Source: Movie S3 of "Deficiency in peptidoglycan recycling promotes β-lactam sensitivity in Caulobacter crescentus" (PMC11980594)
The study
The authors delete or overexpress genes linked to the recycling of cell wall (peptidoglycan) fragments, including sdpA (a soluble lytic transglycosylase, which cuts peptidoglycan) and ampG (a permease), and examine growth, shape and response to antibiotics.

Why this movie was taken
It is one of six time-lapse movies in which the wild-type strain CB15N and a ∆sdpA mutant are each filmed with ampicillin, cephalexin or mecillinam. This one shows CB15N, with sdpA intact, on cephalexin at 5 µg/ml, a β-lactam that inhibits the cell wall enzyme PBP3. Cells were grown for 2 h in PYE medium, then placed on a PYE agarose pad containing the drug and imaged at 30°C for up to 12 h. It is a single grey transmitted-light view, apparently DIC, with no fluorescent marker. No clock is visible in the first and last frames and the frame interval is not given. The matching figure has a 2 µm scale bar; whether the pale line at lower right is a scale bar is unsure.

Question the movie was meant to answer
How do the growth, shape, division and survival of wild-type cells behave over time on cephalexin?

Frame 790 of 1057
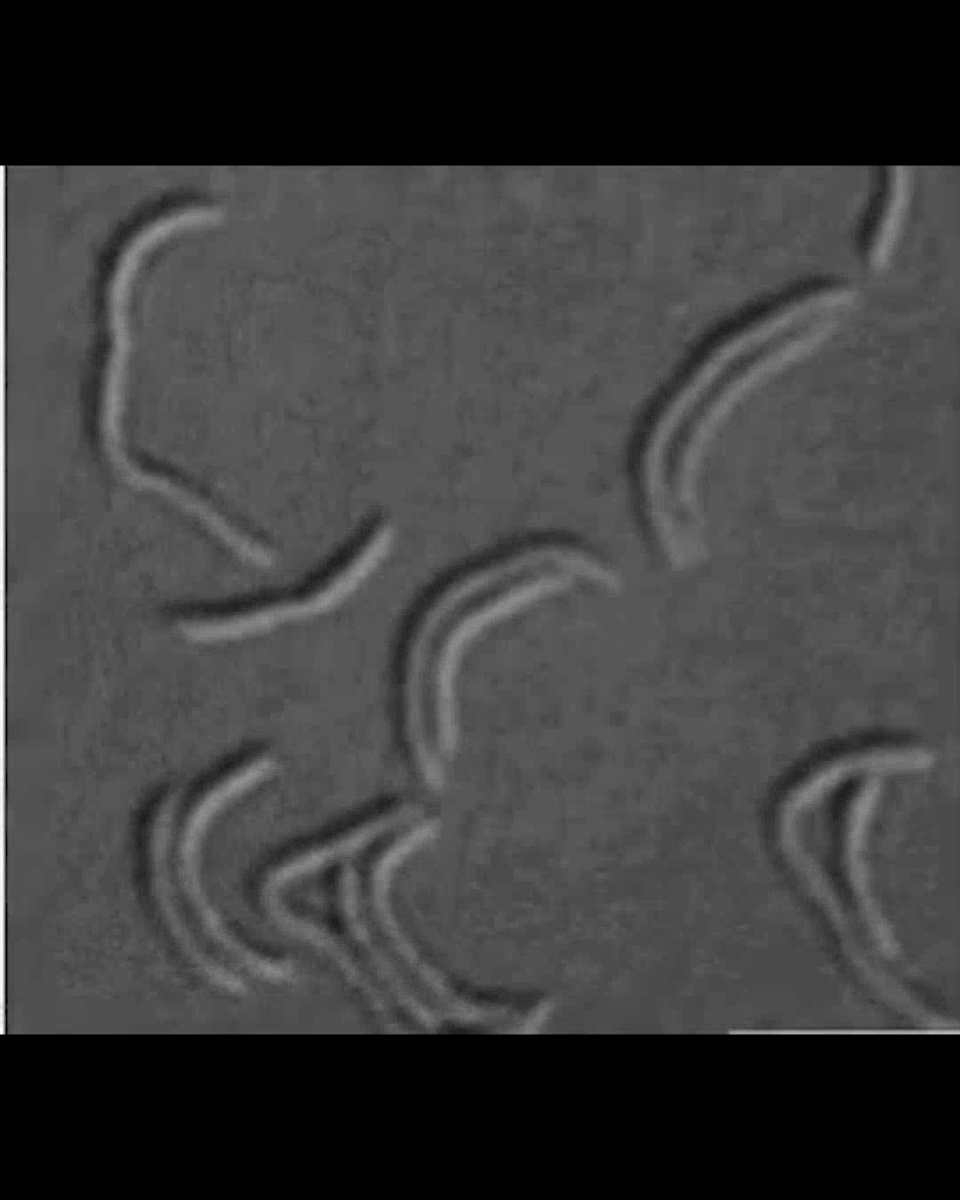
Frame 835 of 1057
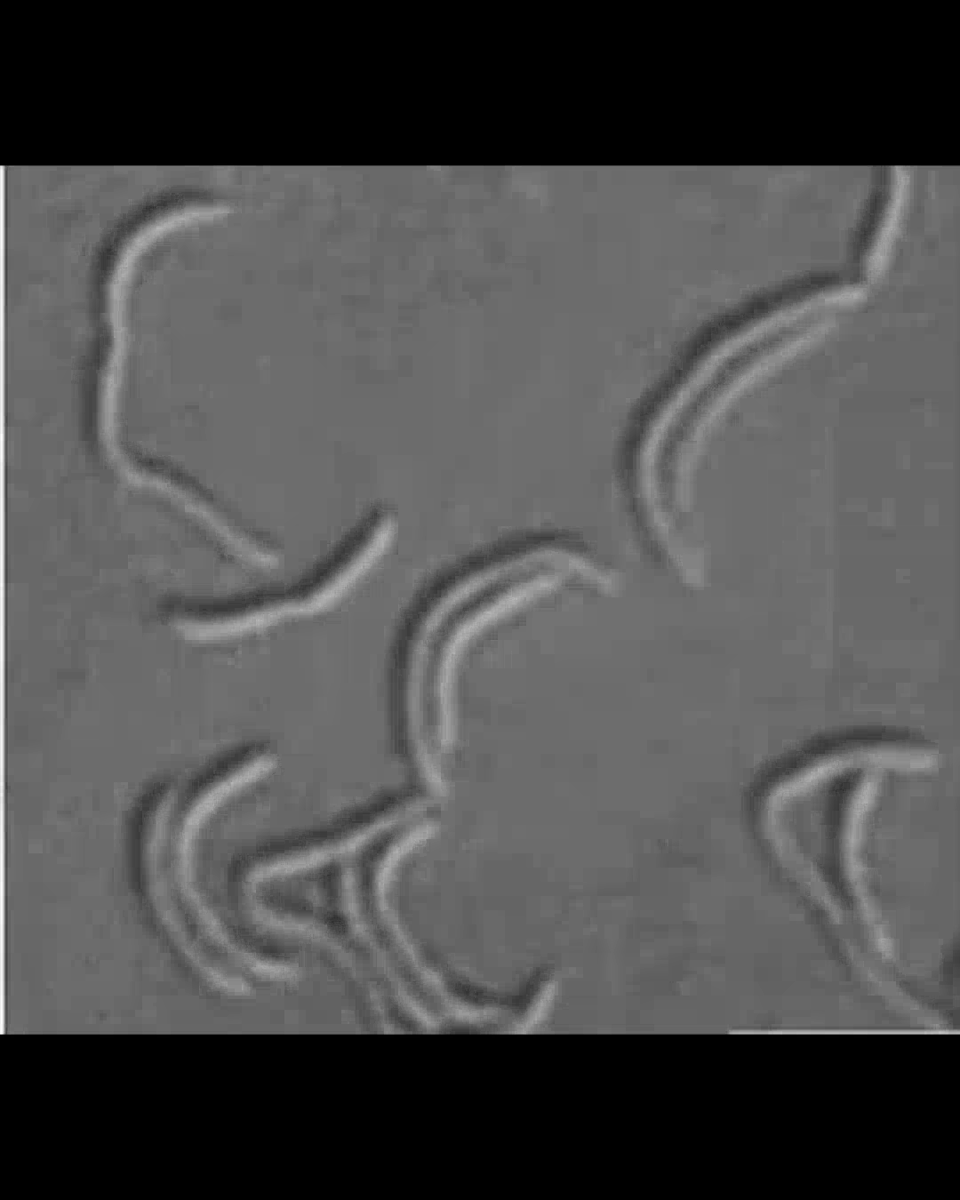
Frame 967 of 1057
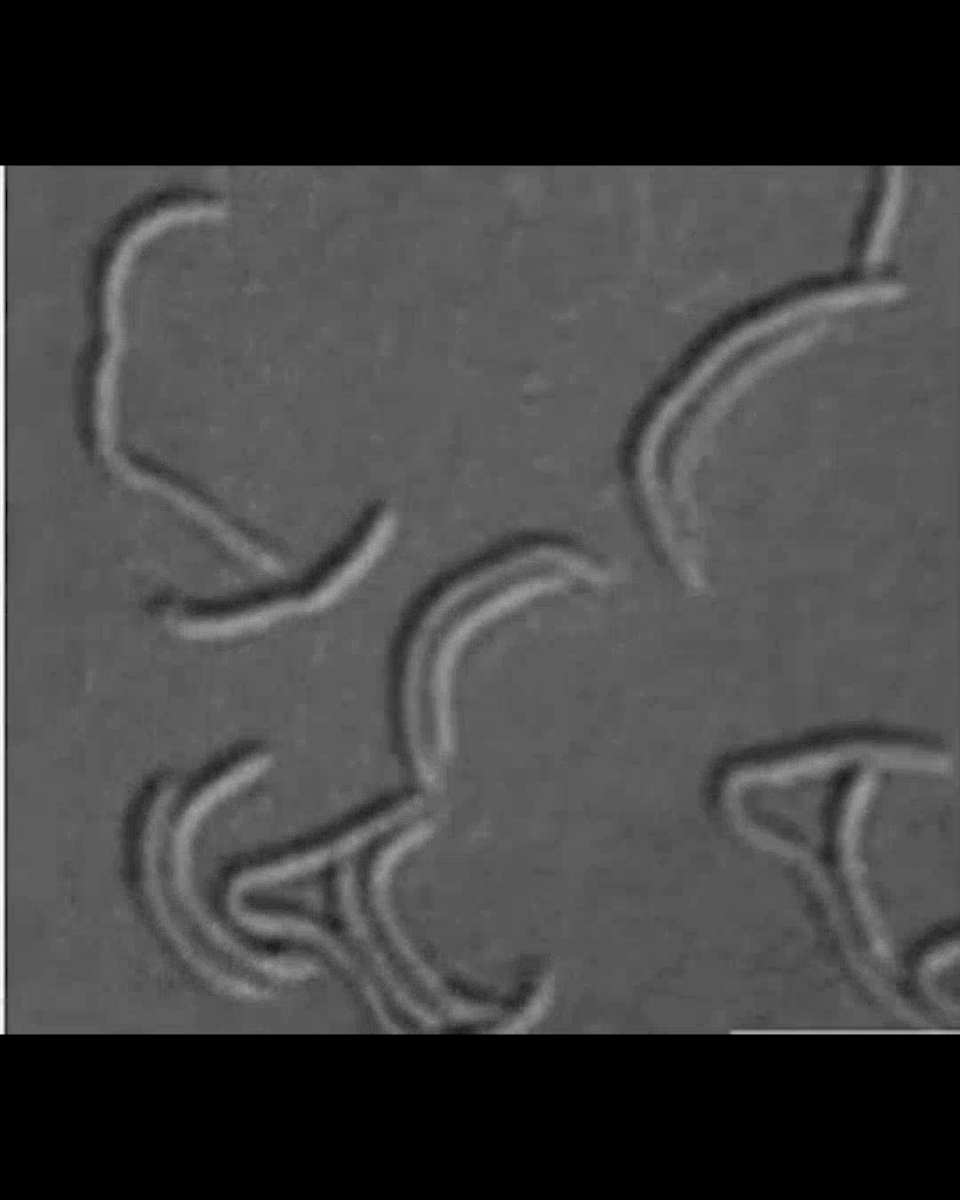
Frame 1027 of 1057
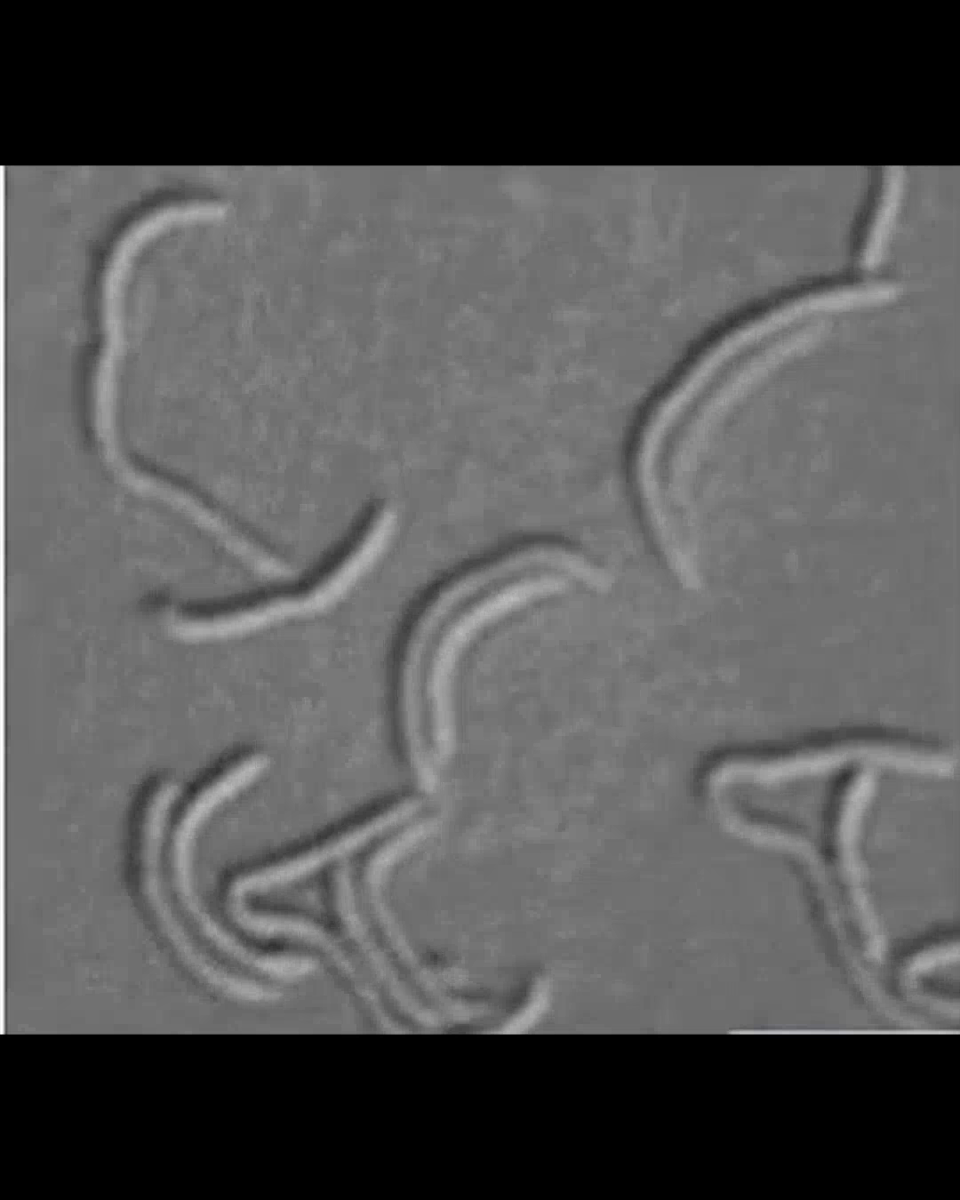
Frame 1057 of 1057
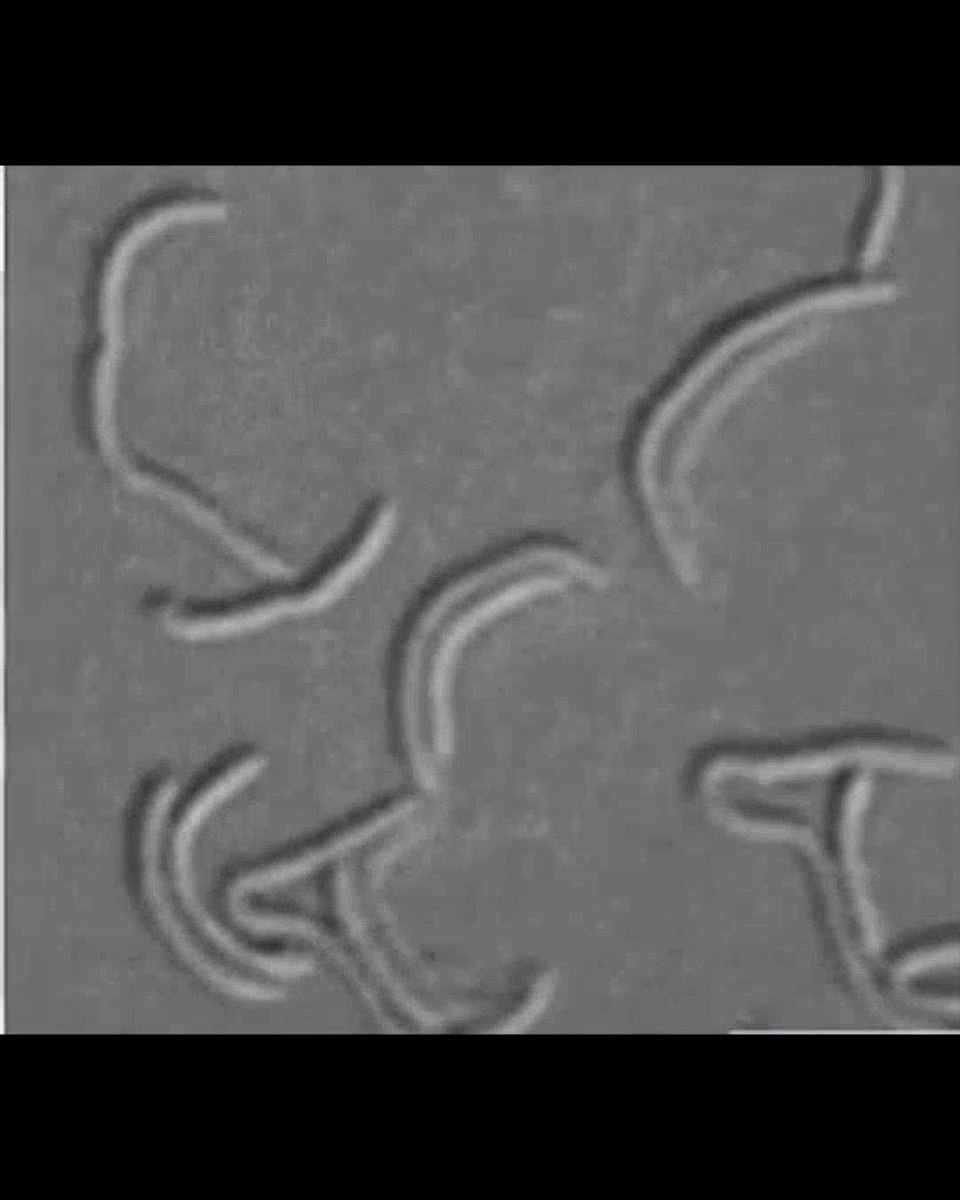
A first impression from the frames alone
A filament loses contrast along its length without a bulge or break. The innermost cell pales and then fades sharply to an outline, while the cells touching it stay contrasted. A small dark spot appears beside it shortly before. Loss of density with the rod outline kept suggests leakage through a small envelope failure rather than the bulge-and-burst lysis often described for β-lactams. It starts only at the very end, after many hours if the movie spans 12 h, so it could be the first sign of delayed death in filaments that otherwise look intact. A lift out of focus is not excluded.

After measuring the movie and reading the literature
One wild-type filament of about 14 fades abruptly
At the very end of a long cephalexin exposure, one of about 14 visible wild-type Caulobacter cells gains a small bump-like feature and then turns abruptly into a pale ghost, which looks like the lysis the paper shows in its mutant.

What cannot be tested comes first. The movie has no dye or reporter and stops one source image after the event, so death is inferred. It is one cell of about 14 visible.

Wild-type Caulobacter on cephalexin grows into long curved filaments. The first reader saw the innermost filament of the lower trio turn pale in the last frames and proposed leakage without a bulge.

The fade is real. About 72 source images are each held for about 15 frames. At the change from 1029 to 1031 the filament's lower arm drops from 12.1 to 6.9 in local contrast while the touching cell stays level. The step is 9-10 times this cell's usual variation. A whole-field scan of 26 image changes found one persistent drop above 25%, and it was this cell.

'Without a bulge' is doubtful. The dark spot beside the filament is paired with a bright patch in the cells' own shear direction. From 999 to 1029 the pair strengthens more than at any of 720 other places, though it ranks only third in each separate step. A small side bleb is the likeliest reading, at about 70%. Against it, the onset coincides with a compression refresh, and another filament carries a dark spot at its tip and does not fade.

Other movies show what such a change usually is. In the sdpA mutant on mecillinam a filament with an unmistakable side bleb becomes a ghost between two images (71 to 39). In the mutant on cephalexin about 6 of 24 cells end as ghosts; one fell from 100 to 27. Focus lift is less likely: blur strong enough to cause this contrast loss would soften the edges, and they stay sharp. That control is synthetic, and the slow paling before the step and a gradually fading filament end elsewhere keep the rival alive. Scans of the two ampicillin movies were not usable, so absence there is unproven.

The paper describes wild-type cells on cephalexin as elongating and reserves lysis for the mutant. Fig 4 shows a different wild-type filament, intact at 12 h; Fig 1A shows that wild type plates well on the drug. Supplementary Fig S3 could not be opened. Bulge-then-lysis on cephalexin is well described in E. coli, and wild-type Caulobacter lyses at very high ampicillin.

So this is most simply one late lysis of a known kind, in one cell, not mentioned in the passages read. It gives no rate and no mechanism. Longer recordings with a membrane-integrity dye and cell counts would settle it.

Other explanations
(1) Lift or tilt out of focus, about 8%. For: slow paling from ~969; in the upper-right pair one filament's end pales from SD 16.2 (639) to 11.0 (759) without an abrupt step. Against: abrupt, one cell, sharpness kept. Caveat: the blur control is Gaussian, not true DIC defocus, and the upper-right end also keeps its sharpness (0.155-0.166), so the test has no real defocus example. 
(2) Leakage with no bulge (first reader), about 5% as a complete account: the bump argues against it, but if the spot is unrelated debris this reading regains weight. 
(3) Codec or brightness artefact, about 2%: refresh at 1001 and brightness jumps at 1031 and 1045, but neighbours do not share the 1031 drop; affects dating of the spot and part of the last step.

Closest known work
Nearest: PMC11980594 (source; opened, passages and Figs 1, 4): same ghosting on the same drug and dose, in ∆sdpA; differs in strain and in being much more frequent. PMC7082316 (opened, passages): wild-type E. coli on cephalexin pads elongates, bulges on one side and lyses; timing depends on dose. PMC8372035 (opened, passages): cephalexin E. coli bulge, swell and lyse. PMC13046382 (opened, passages): wild-type Caulobacter lyses at 5000 µg/ml ampicillin and filaments at 500; different drug and dose. PMC10333910 (abstract opening only): lysis probability rises with filament length. Left as new: one unreported, late, lysis-like event in a single wild-type Caulobacter cell on 5 µg/ml cephalexin.

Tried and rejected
First contrast script failed silently, rerun. Fixed-line contrast made the 'right tip cell' seem to fade (71->33); a box did not support it (22-24 until 1043). Upper-right pair as an earlier ghost: gradual, end only, not claimed. Cross-movie scan: first version swamped by field-wide contrast changes; normalised version found the Movie 6 case and part of Movie 4, but failed on Movie 1 (342 flags), was coarse on Movie 5 (12 images), gave unverified flags on Movie 2, and in the main movie flagged one moving filament tip at (825,322), frames 631-661, a false positive by eye; it could not reach the last images. Growth arrest of this filament before the fade was not measured.

